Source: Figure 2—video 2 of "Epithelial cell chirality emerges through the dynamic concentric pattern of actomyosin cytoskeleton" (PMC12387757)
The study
The authors culture isolated Caco-2 cells, a human epithelial line from colorectal adenocarcinoma, sparsely on collagen-coated glass. They film them live and use cytoskeletal inhibitors, among other methods, to ask how left-right asymmetric (chiral) behaviour arises in one cell.

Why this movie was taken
It is one of a set of inhibitor movies. The cell is treated with jasplakinolide (10 nM), which stabilises F-actin by blocking its depolymerisation. Left panel: differential interference contrast (DIC), showing cell outline, nucleus and cytoplasmic texture. Right panel: Lifeact-RFP (red), which labels F-actin; per the methods, a maximum projection of 7 spinning-disk confocal planes 0.5 µm apart. Both panels show the same cell. Methods give one image every 15 min, with inhibitor added about 40 min before imaging. The printed clock runs from 0 to 300 min; the paper does not say exactly what its zero marks. Scale bar 20 µm.

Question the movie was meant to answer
When F-actin is stabilised, what do the cell's shape, its actin, and its nucleus and cytoplasm do over time?

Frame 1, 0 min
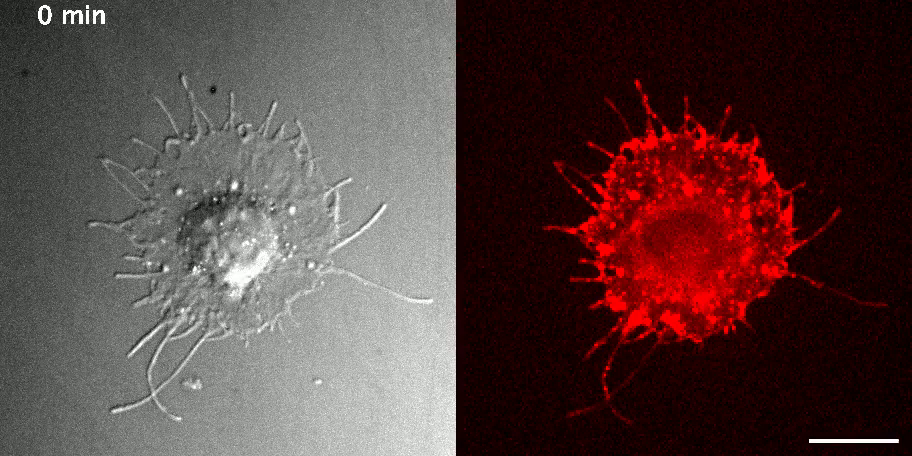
This is a single Caco-2 epithelial cell without neighbours, so any left-right bias in its behaviour must arise from its own cytoskeleton and its contact with collagen. In such cells, actin normally polymerises at the edge, is moved inward partly by myosin II, and is disassembled so that its subunits can be reused. That cycle can push the membrane outward and drag the cytoplasm and nucleus. Jasplakinolide blocks the disassembly step, so the movie asks which of these movements depend on turnover.

The cell is well spread and nearly round, about 45 µm across, with a thin peripheral lamella around a thick central region that holds the nucleus and many granules. Slender processes radiate from its margin, some curved; the longest, at the lower left, is about 30 µm. Lifeact labels them, so they contain F-actin; one frame cannot tell growing filopodia from retraction fibres. Lifeact is strongest in clumps along the margin, often at the bases of processes, with puncta across the lamella and a dimmer nuclear area. No long stress fibres or continuous actin rings are evident. The untreated cell in the study's companion movie looks different, with a smooth ruffling edge, actin bundles and no long filopodia, so the clumps and processes may already reflect the drug, probably present for some time. Rotation cannot be judged yet.

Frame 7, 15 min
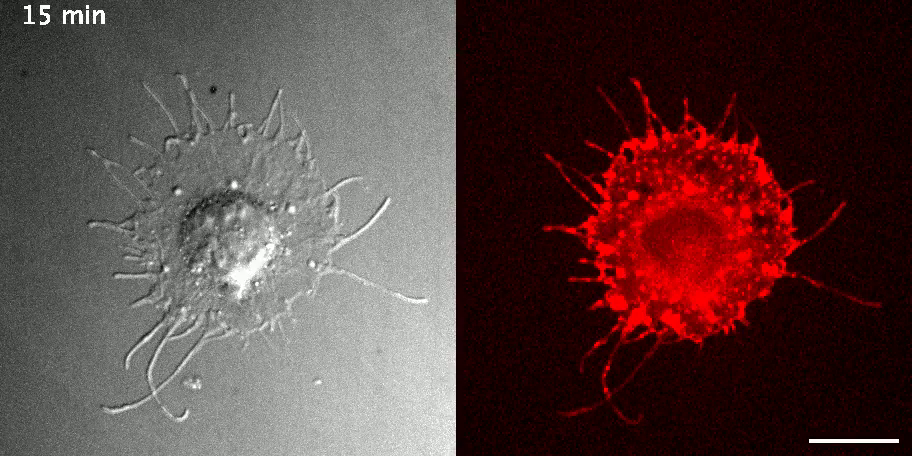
The cell can still extend actin-filled processes with depolymerisation blocked. Several have lengthened by about 2-4 µm in 15 min while the margin at their bases barely moved. Retraction fibres lengthen as the cell edge withdraws, so these at least behave like filopodia. Jasplakinolide does not block filament assembly, so polymerisation at the tips is the likely driver, though actin bundles sliding outward could also contribute. Other processes have bent or curled with little change in length, so parts of them are probably not anchored to the collagen.

The lamella is nearly static. The larger marginal F-actin clumps keep their shapes and places, as expected if stabilised filaments turn over slowly. Lifeact looks brighter around the nucleus, but the lamella and the cell-free background brighten too, by about 7-10%, so little of this rise can be read as F-actin accumulating there. The granules and nuclear relief have shifted slightly, but this one interval shows no consistent rotation.

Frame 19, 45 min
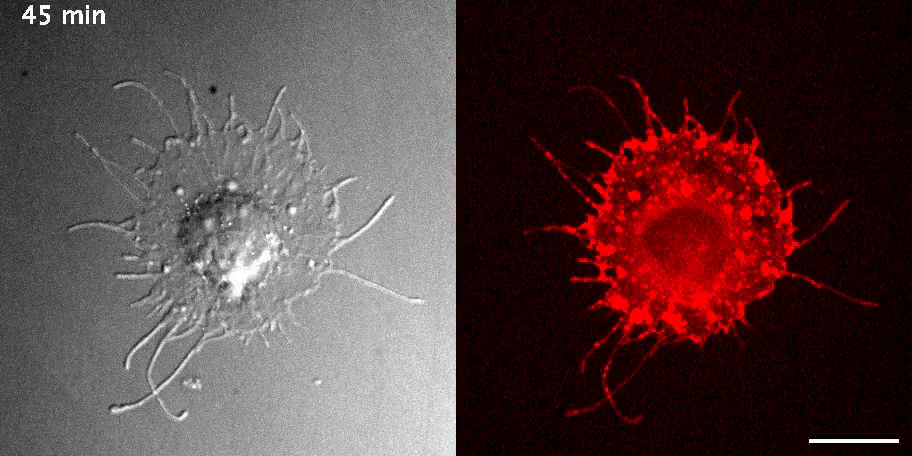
The cell keeps extending F-actin processes, but in separate bursts rather than together. A process at the upper left adds roughly 6 µm by 30 min, bows to one side as it does so, and then stops. Two others further down that side stay almost still at first, then each gain about 4 µm between 30 and 45 min. The margin behind them does not withdraw, which strengthens the case for filopodia over retraction fibres. Other long processes change little or shorten slightly, so extension is probably set locally, perhaps by polymerisation at individual tips.

The cell body is almost stationary. Marginal clumps and larger lamellar puncta keep their positions, as do several granules, so this interval shows neither clear inward actin flow nor consistent rotation of nucleus or cytoplasm. That fits a network whose movement depends on filament turnover, though without an untreated comparison in this movie it is not proof. Lifeact around the nucleus, compared with the lamella, is no higher than at the start, so F-actin is not building up there.

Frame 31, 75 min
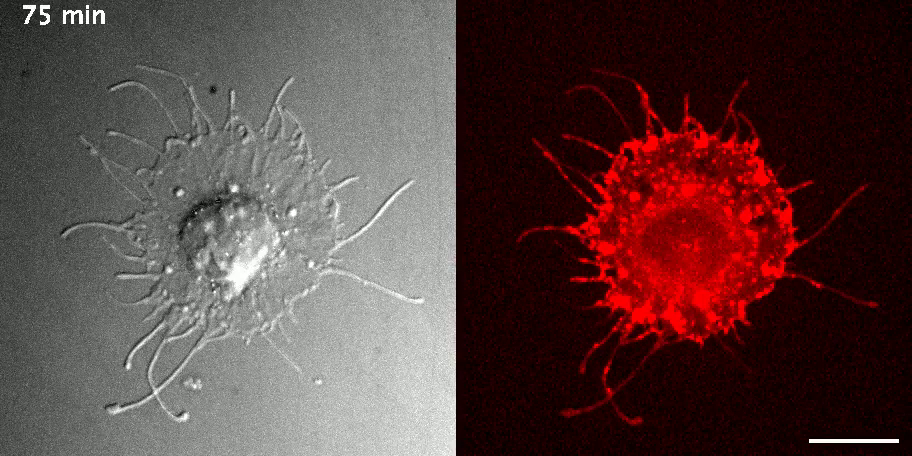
The cell is still lengthening filopodia in local bursts while the actin network beneath them stays in place. Between 45 and 60 min, three processes at the upper left, top and right each gain roughly 4-6 µm, then nearly stop. The top one's new distal part bends aside and is only faintly labelled by Lifeact, so it probably holds few filaments. By 75 min another process about 10 µm long has emerged from the lower margin, where only short spikes were visible before. It is also faint, and it probably grew within 15 min, though an existing filopodium could have dropped into the focal range.

Continued growth suggests that the cell still has polymerisable actin despite the block on recycling, although sliding of existing bundles would not need it. Marginal clumps and large lamellar puncta, including the bright ones beside the nucleus, barely move. The nuclear region's relief and haze change slightly, perhaps through a height change, but neither granules nor puncta circulate together. Filopodial extension is thus separable here from rotation of the cell interior.

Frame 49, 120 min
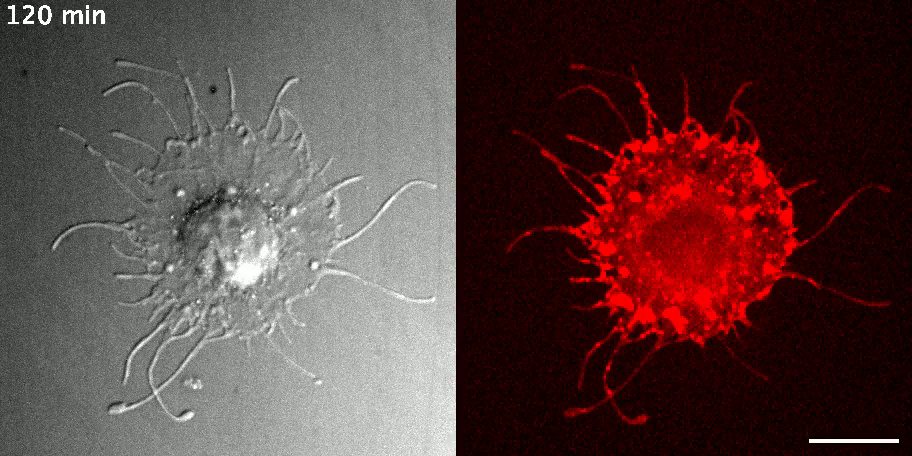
The cell is still exporting F-actin into its filopodia while its body stays locked in place. The top filopodium roughly doubles in length, gaining about 5 µm mainly after 90 min, while its base stays fixed. Its outer shaft is more faintly labelled than the short, bright process it came from, so it probably contains fewer filaments. Elsewhere growth remains unsynchronised: an upper-left filopodium stays still until 90 min, then gains about 5 µm in 15 min, whereas the upper right one lengthens more gradually.

The new growth curves, but not with one handedness: followed outward, the upper right tip turns right and the left-hand one turns left. This fits slender bundles bending locally better than a twist imposed on all of them, although a projection hides vertical coiling.

Marginal clumps, lamellar puncta and most outer granules hold position. The perinuclear haze becomes more diffuse and the nuclear relief shifts, perhaps as the thick centre changes shape, without sustained rotation. Stabilised F-actin thus still permits protrusion without visible whole-cell circulation.

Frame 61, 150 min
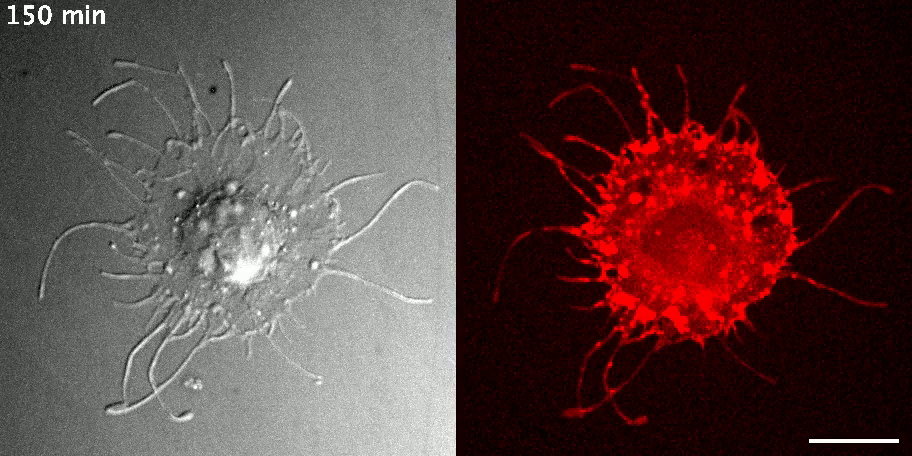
The cell continues to lengthen individual filopodia without moving its body, so polymerisable actin probably still reaches some of them. The left-hand one gains about 8 µm by 135 min, then about 3-4 µm more, whereas a filopodium on the right gains about 5 µm, mostly after 135 min. The arched upper-left one, stalled since 30 min, restarts and adds about 4 µm by 135 min. Its neighbour shortens by about 2 µm, perhaps because its bundle is drawn inward; shortening does not prove depolymerisation. The left-hand and arched ones turn left as they grow, but the right-hand one bends slightly right, so curvature still has no single handedness.

The stability of the perinuclear puncta suggested earlier does not extend to all of them: the bright F-actin cluster above the nucleus loosens and fades through 150 min, while a few bright puncta appear over the nucleus itself. The nuclear border is sharper, yet the haze around it falls toward the level of the lamella. Local actin rearrangement or a height change in the thick centre could explain this. Marginal clumps hold position, and neither nucleus nor granules rotate together.

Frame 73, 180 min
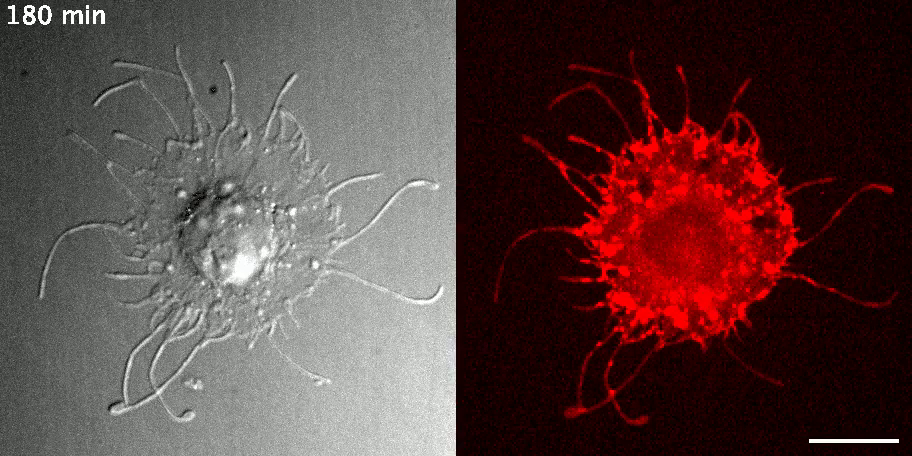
The cell keeps adding to a few filopodia while others stop, so growth is still set filopodium by filopodium. One left of the top filopodium gains about 4 µm, mostly after 165 min. The lower right-hand one gains 3-4 µm in the same period, and its tip hooks to the left, extending a leftward curve that its outer end has had since the start; nearer the cell the same shaft bends right. One bundle can thus curve both ways, which argues against one fixed twist along its length. The left-hand filopodium, the fastest before, has stopped; its tip may have run short of actin or of elongation factors such as formins.

Marginal clumps hold position, but the centre is remodelled slightly. The small F-actin puncta over the nucleus are gone by 180 min, and the nuclear border blurs because the haze around the nucleus has faded almost to the level of the lamella. F-actin may be leaving the cortex there, or the centre may have risen beyond the roughly 3 µm deep imaged volume; the rounder nuclear relief in DIC is compatible with the second, but does not prove it. Neither the nucleus nor the granules circulate, so slow central change continues without rotation.

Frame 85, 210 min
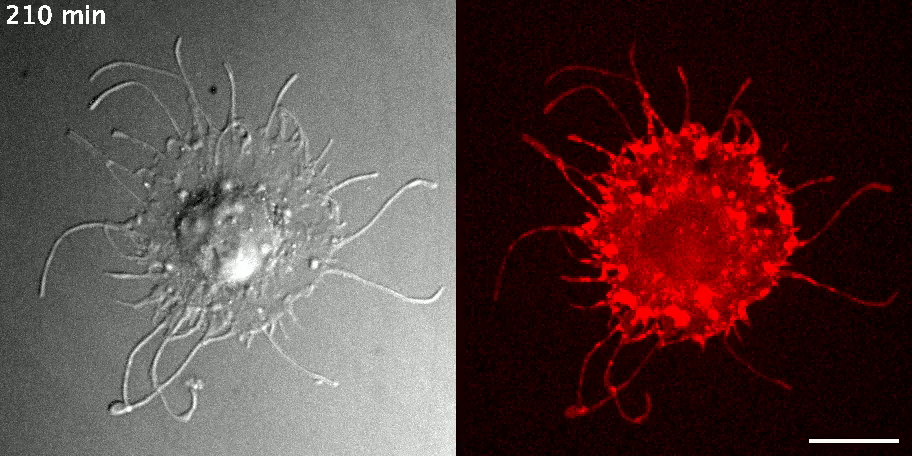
The cell still extends selected filopodia while its body stays in place. An upper-left filopodium gains about 6 µm, mostly by 195 min, as does one below the cell, whose tip curls upward until it meets a particle on the substrate and stops there; a faint, short one on the left also lengthens. The left-hand and right-hand filopodia that had grown fastest stay nearly still, so the bursts have moved to other sites. Both main growers turn left when followed outward. Two examples cannot establish a bias, especially as the upper-right filopodium keeps its right bend. Next to the upper-left one, a sharply kinked shaft relaxes into a smooth arch with little net growth, as an elastic bundle might after losing an attachment.

The haze around the nucleus now barely exceeds the lamella, so the earlier perinuclear excess of F-actin signal has not returned. The dimmer cell at 210 min is not evidence of actin loss, because lamella and background dim with it. Discrete puncta persist beside the nucleus, and some marginal clumps reshape locally, but neither nucleus nor granules circulate.

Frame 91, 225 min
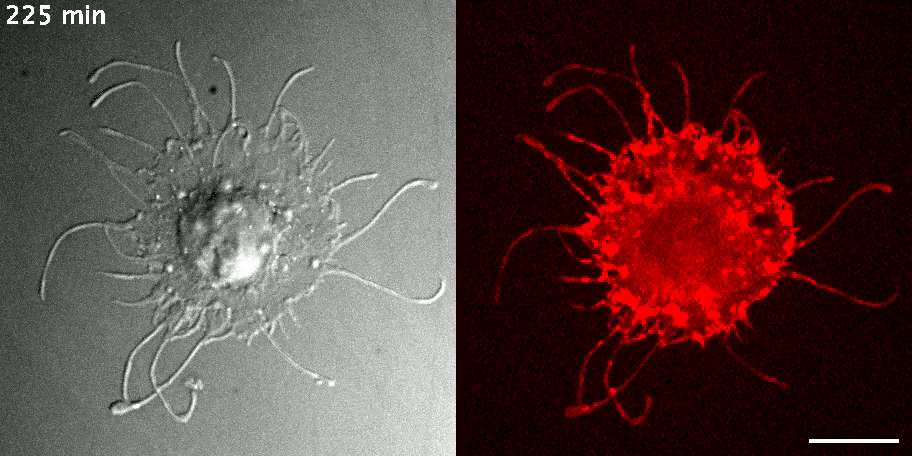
Filopodial growth moves to the top of the cell while the margin stays fixed. Two neighbours each gain about 3-4 µm, yet followed outward one turns left and the other right, so neither shared handedness nor a common drift explains their bending. Most other long filopodia barely change. At the top right, a thin F-actin strand now bridges two of the struts that arch out from the margin, so bundles there are joining sideways as well as lengthening.

The cell's centre does not clearly change. The nuclear region keeps the rounded relief it had before, and the haze around the nucleus brightens only as much as the lamella and background, so it gives no sign of new actin assembly or a change in height. The relief features inside the nucleus keep their places, and granules over it shift locally without circulating together.

The Lifeact-poor patch in the right lamella, present from the start and somewhat wider since about 180 min, persists, perhaps where actin thins locally or an organelle excludes it; the clumps around it hold position.

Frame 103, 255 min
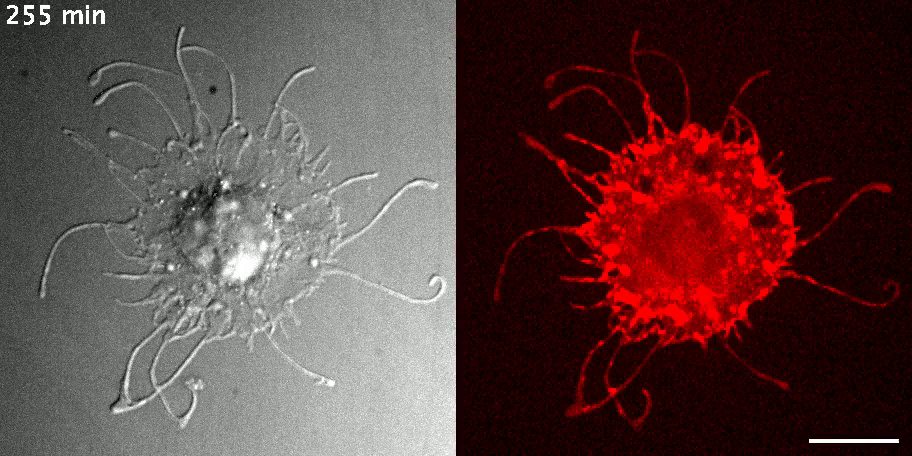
The cell keeps lengthening two filopodia at its top, but one after the other. The outer one gains about 3 µm by 240 min and then stops, while its neighbour adds roughly 7 µm, mostly after 240 min, arching left until its tip meets the outer one's shaft. The lower right filopodium also lengthens, and its tip curls further left into a tight hook. Most of the recently growing tips have now turned left when followed outward, so a weak bias among them is possible. The right-bending filopodia persist, though, and local bending or attachment could produce the same curves.

The centre stays as it was: the haze around the nucleus still matches the lamella, the nuclear relief is rounded, and the relief features inside the nucleus keep their places. Lifeact-poor lamellar patches change shape slightly, while most marginal clumps stay put and neither nucleus nor granules circulate. Growth at the tips therefore still runs independently of any movement of the cell body.

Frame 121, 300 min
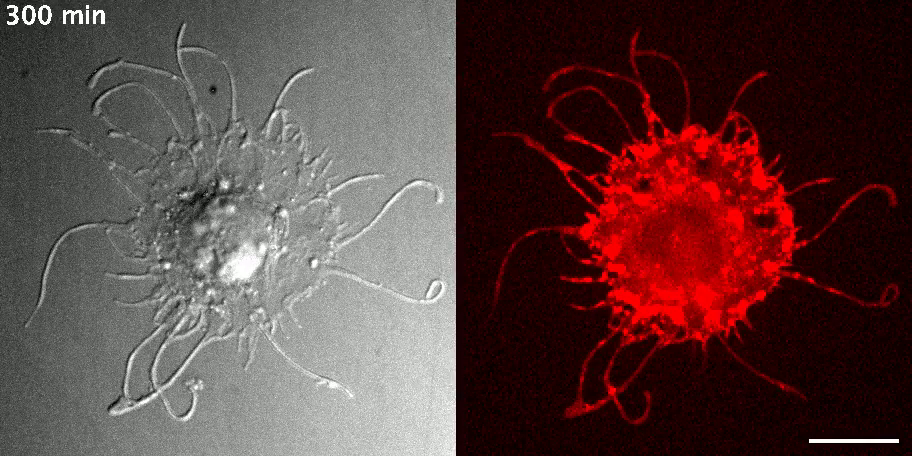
The cell can restart a stalled filopodium after about two hours, so its pauses are reversible and the shortage suggested for the left-hand one was at most temporary. That filopodium gains about 7 µm, nearly all after 285 min. An upper-left one gains about 6 µm by 270 min and then stops, and the lower one adds 4-5 µm late. The arched upper-left filopodium, also still for about two hours, sends out a thin, faint extension of about 6 µm by 285 min that bends sharply back to the left and reaches its neighbour.

The lower right tip closes its left-turning hook into a loop, while its upper neighbour tightens a right-turning hook. A weak left bias remains possible, but opposite curls on adjacent filopodia argue against one imposed twist.

Below and left of the nucleus, separate F-actin clumps join by 270 min into a band parallel to the margin, leaving a lacy zone of strands outside it. These clumps have crept about 2 µm inward since the start, whereas those at the top and right have hardly moved, so a slow local inward movement survives the drug, perhaps driven by residual contraction. Neither nucleus nor granules circulate. Over five hours, then, this cell protrudes without sustained rotation, consistent with rotation needing F-actin turnover, though no untreated cell is shown here.

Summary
This isolated Caco-2 cell keeps extending filopodia while its body stays in place. Jasplakinolide blocks F-actin disassembly but not assembly, so tip polymerisation from remaining monomer probably drives growth, although sliding of bundles could contribute. Lifeact labels the processes, and their bases stay fixed while tips advance, so they are growing filopodia rather than retraction fibres. Growth comes in separate bursts: at the upper left and top by 75 min, on the left by 150 min, at the top by 255 min, and on the left again after 285 min. The total filopodial length visible outside the body roughly doubles, from about 230 to 490 µm, and many filopodia end arched, looped or touching a neighbour.

The spread outline barely changes. Marginal F-actin clumps persist throughout, as expected of stabilised filaments. Those at the lower left creep about 2 µm inward over five hours and by 270 min join into a band parallel to the margin; those at the top and right hardly move. The centre changes slowly: a perinuclear F-actin cluster fades from about 120 min, and the haze around the nucleus, about 1.2 times the lamella at first, falls to the same level by 195 min and stays there. Neither nucleus nor granules show sustained circulation; the net nuclear turn is about 10° or less in 300 min.

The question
The movie answers partly. It describes this cell clearly: with F-actin stabilised, the body keeps its shape and position, filopodia lengthen, marginal actin clumps persist and later coarsen, and the centre shifts locally without sustained rotation. The 0, 75, 150, 225 and 300 min frames show this. Fifteen-minute sampling and changing nuclear relief could hide small or back-and-forth turns, and rapid actin flow could also be missed.

This movie contains one cell, no pre-drug period and no untreated comparison. The study's companion movie of an untreated cell supplies one: its nucleus turns clockwise as displayed by roughly 85° per hour, its edge ruffles, and it has no long filopodia. Against that, the lack of rotation here is striking and supports a need for actin turnover. It remains one cell against one, and the drug could also act by depleting monomer or stiffening the cortex. In neuronal growth cones a much higher dose (500 nM) lowered barbed-end density at the edge and made the edge retract (PMC3281045), so growth here suggests that 10 nM leaves usable monomer.

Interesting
1. Among filopodia traced at 300 min, seven turn left by more than 45° when followed outward (two upper-left, top, left, two lower-left and lower-right ones), and two turn right. A weak helical bias in bundle growth is possible, but this is too few to establish it, and local attachment could produce the same curves. Growth-cone filopodia rotate as a right-handed screw, probably through myosin V (PMC5736583), so chirality in such bundles has a precedent. Confidence is low. Tracking tips in 3D across many cells, with image orientation calibrated and formins or myosins perturbed, would test it.

2. Filopodia pause and restart separately; the left-hand one stalls for about two hours before regrowing. I am confident of the pauses but not their cause: tip elongation factors, monomer supply or adhesion could set them. Faster imaging of tagged formin, VASP or myosin X, with actin photobleaching, could separate these.

3. The lower-left clumps move inward and fuse while clumps elsewhere stay put. Residual myosin II contraction acting on filaments that cannot disassemble could do this, as could local new assembly. Confidence is moderate for the movement and low for the cause; imaging myosin light chain with actin, and adding blebbistatin, would test it.

4. Lifeact-poor patches lie in the lamella from the start; the one on the right is wider from about 180 min and remains at 300 min. They could be actin-depleted zones or vesicles excluding actin. Their presence is fairly certain, their identity unknown. Membrane and fluid-phase dyes, with z-stacks, would distinguish these.

